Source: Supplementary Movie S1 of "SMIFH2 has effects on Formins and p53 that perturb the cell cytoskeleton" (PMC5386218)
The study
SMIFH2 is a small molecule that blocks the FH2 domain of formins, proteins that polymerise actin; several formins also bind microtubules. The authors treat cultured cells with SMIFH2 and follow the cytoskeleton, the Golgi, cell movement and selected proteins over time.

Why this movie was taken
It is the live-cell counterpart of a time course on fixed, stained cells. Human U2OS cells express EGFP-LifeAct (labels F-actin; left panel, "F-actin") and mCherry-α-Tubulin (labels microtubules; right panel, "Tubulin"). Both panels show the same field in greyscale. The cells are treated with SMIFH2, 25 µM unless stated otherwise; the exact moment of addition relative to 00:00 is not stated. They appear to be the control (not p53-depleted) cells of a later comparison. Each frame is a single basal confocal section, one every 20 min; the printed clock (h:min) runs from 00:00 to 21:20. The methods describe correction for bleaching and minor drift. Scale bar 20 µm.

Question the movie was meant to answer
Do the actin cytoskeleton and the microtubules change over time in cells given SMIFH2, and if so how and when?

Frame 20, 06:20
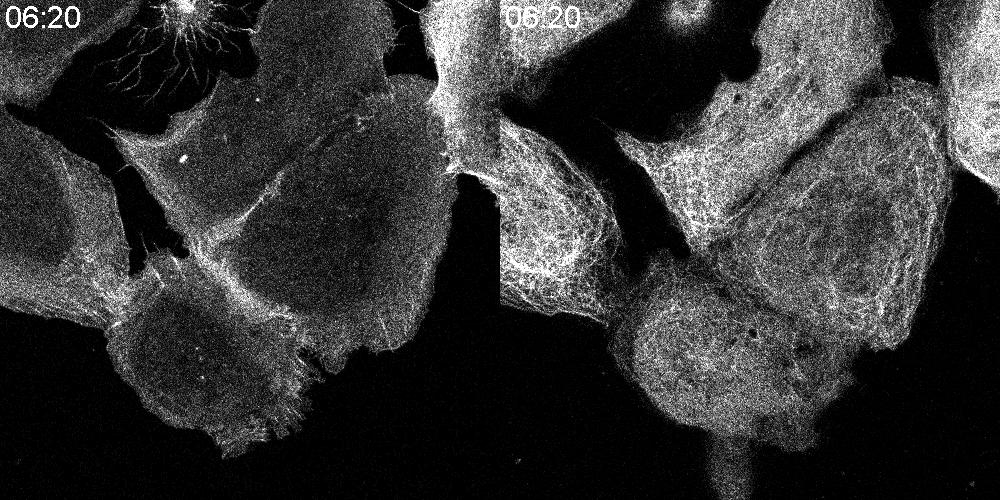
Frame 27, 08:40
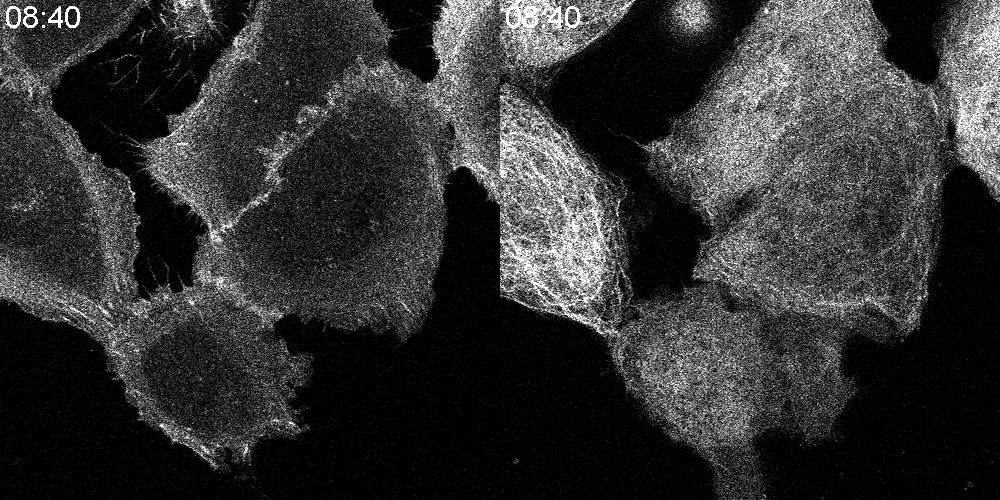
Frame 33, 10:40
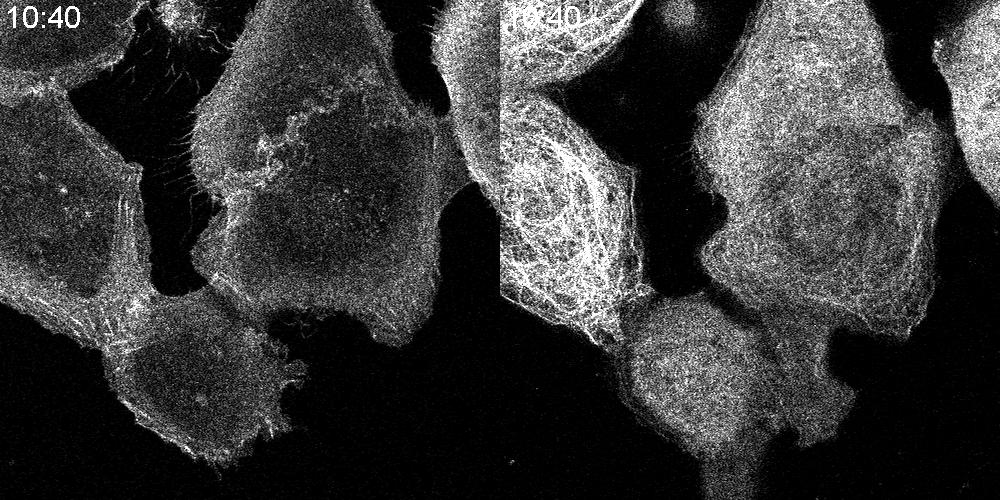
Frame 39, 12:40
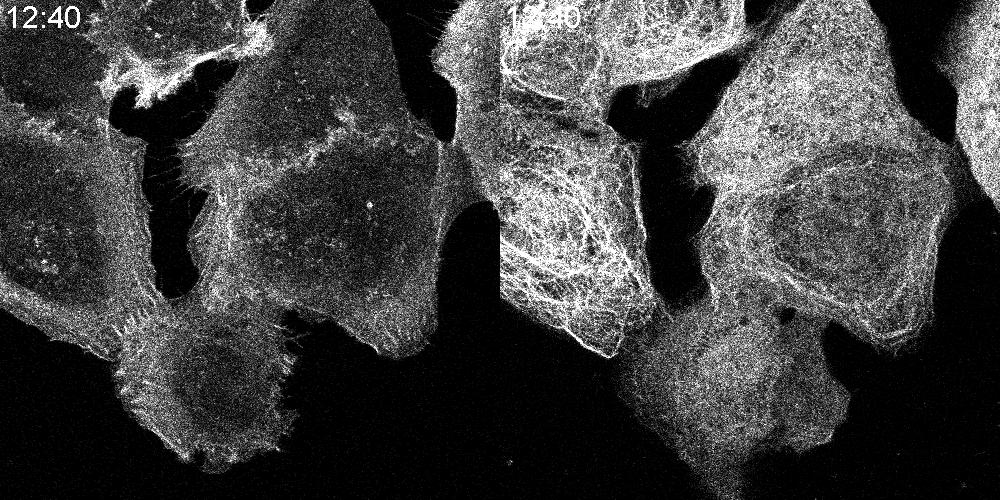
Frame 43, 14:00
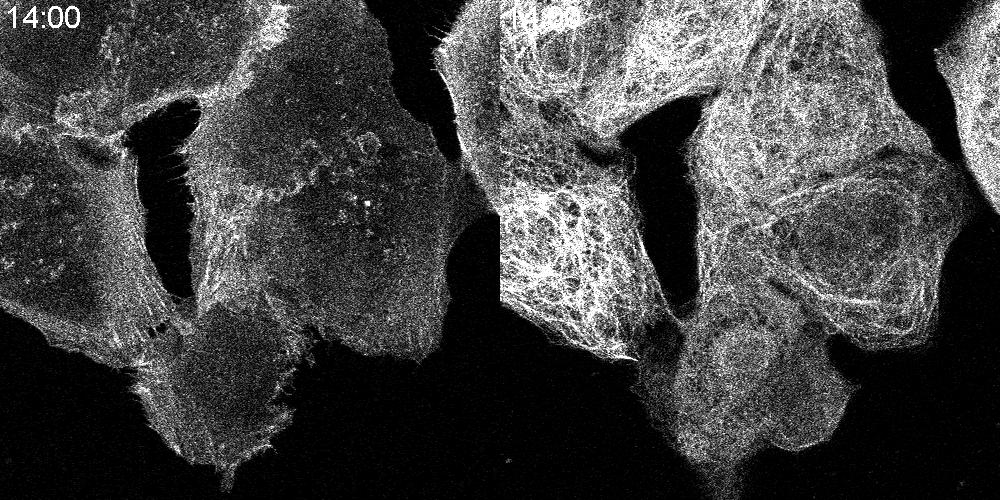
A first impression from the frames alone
Adjacent cells take opposite microtubule fates, even haze versus thick circumferential loops, and the haze cells later rebuild filaments. Seen: the lower and then the upper cell show mostly even tubulin haze with small dark holes, while the left cell a few micrometres away holds sharp thick loops in the same section; filaments return in the upper cell around 14:00 and the lower cell around 15:20. Inference: organelle-like holes standing out in negative contrast fit soluble tubulin filling the cytoplasm, so depolymerisation is likely. The cell-by-cell timing suggests differences in drug uptake, metabolism, cell-cycle stage or pool of stable microtubules.

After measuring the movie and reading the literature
Neighbouring drugged cells lose microtubules at different times
In three small fields of human cells given the formin blocker SMIFH2, 5 of the 9 cells followed lost nearly all visible microtubules for hours while close neighbours still showed theirs, and 4 of those 5 later rebuilt them.

What could not be tested comes first. There is no live vehicle control with tubulin, no stack and no extraction, so neither the cause of the differences nor the complete absence of microtubules is proven.

What is seen: after SMIFH2, neighbouring cells do not lose their microtubules together. I followed 9 cells in three fields. Five turn to even tubulin haze, 4 of those 5 later rebuild filaments, and 4 never go fully to haze. Adjacent cells are in opposite states in 3 of 3 fields. In Movie S1 the lower and upper cells become haze at about 06:40-07:00, the upper earlier than the first reader thought, and filaments return at about 12:40-13:20 (upper) and 15:00-15:40 (lower). The left cell keeps thick curved filaments, and the right is intermediate.

What is measured: a line score falls from 7.6 to 4.3 (lower) and 7.8 to 4.3 (upper), while the left stays at 6.4-7.1 up to frame 48. Dimming the left cell to match removes roughly half the gap; the rest holds with a usable margin in 6 of 7 frames. The strongest case is shp53 #2 in Movie S5: two cells with networks exceed their haze neighbour in 53/54 and 54/54 frames, and in 54/54 and 53/54 after brightness matching. There the haze cell is the brightest of the three, so marker level does not explain it.

What went against it: in shp53 #1 the staggered loss and regrowth is plain to the eye but supported in only 5 of 7 and 3 of 5 frames, and an edge-sensitive score pointed the other way. Two early scores failed. A fixed-box score showed no drop at haze onset.

Depolymerisation is still the best reading. Fixed projections of U2OS show diffuse tubulin at 2-8 h, unchanged tubulin protein and recovery at 16 h. The argument from dark holes fails, because filamentous cells have holes too.

The cycle of loss and regrowth is the paper's headline, citing Movie S1; its author's review repeats it. What is left as new is the mixture between adjacent live U2OS cells, which qualifies the statement that U2OS lack microtubules up to eight hours, with dose time on the clock unknown. Mixed fields are visible but not discussed in the fixed MEFs. Uneven drug inactivation is one guess. Nine cells cannot give a proportion, and uneven drug response is ordinary, so interest is modest.

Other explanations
1) Focus or cell height. For: single section, widened pinhole, rounded lower cell with an out-of-focus tail. Against: crisp actin on the S1 lower cell; projections in Fig 1A also lack filaments. Actin sharpness was not measured in the shp53 #2 haze cell, so height is not excluded there. About 10% as main cause.
2) Signal-to-noise or mCherry-tubulin level. For: the left S1 cell is brighter and dimness explains roughly half of its gap. Against: in shp53 #2 the haze cell is the brighter one (mean 153-189 vs 63-109, frames 7-61) and equal dimming leaves the difference. About 5%.
3) Spontaneous change or phototoxicity. For: no live DMSO tubulin control. Against: fixed, unimaged SMIFH2 cells lose microtubules and DMSO cells do not. About 5%.
4) Mitosis. No spindle or division seen in the frames viewed; mitosis reported rare in drug. Under 3%.
5) Dying cells. Against for 4 of 5 haze cells, which rebuild; not excluded for the shp53 #2 bottom cell.

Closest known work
Nearest opened: PMC5386218 (source). Same: drug, cells, depolymerisation-repolymerisation cycle, same movies. Differs: a population time course; resistant microtubules mentioned for HCT116 only. Left as new: adjacent live U2OS cells in opposite states in 3 of 3 fields. PMC10218792 (2023 review by the source author, opened): restates the cycle and intracellular inactivation; nothing on cell-to-cell differences in the passages read. Not opened, abstracts only: PMC8635970 (beta-cell microtubule stability differs between cells, no SMIFH2), PMC4061085 (another inhibitor, IC261, depolymerises interphase microtubules), PMC8121067 (SMIFH2 inhibits myosins).

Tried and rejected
Lag-3 covariance: no separation. Shuffled-pixel line ratio: biased by pixel correlation, and wrong-way at frame 33. Synthetic noise floor: above real haze in all but one tested frame, so mismatched and not used. Call-27 score in the small S5 panels: weak. Wider-region band-pass variation in S5: can be raised by cell edges and vacuoles, and went against the eye for shp53 #1 at frames 16-21; I no longer cite it as support. Replaced by an interior-mask bright-tail score and a brightness-matched control. Holes as evidence of soluble tubulin: rejected. My earlier wording that shp53 #1 lower rebuilds two hours sooner rests on the eye; the number shows it higher only at 3 of 5 frames, 47-49. Searches for cell-to-cell variability: no direct match.

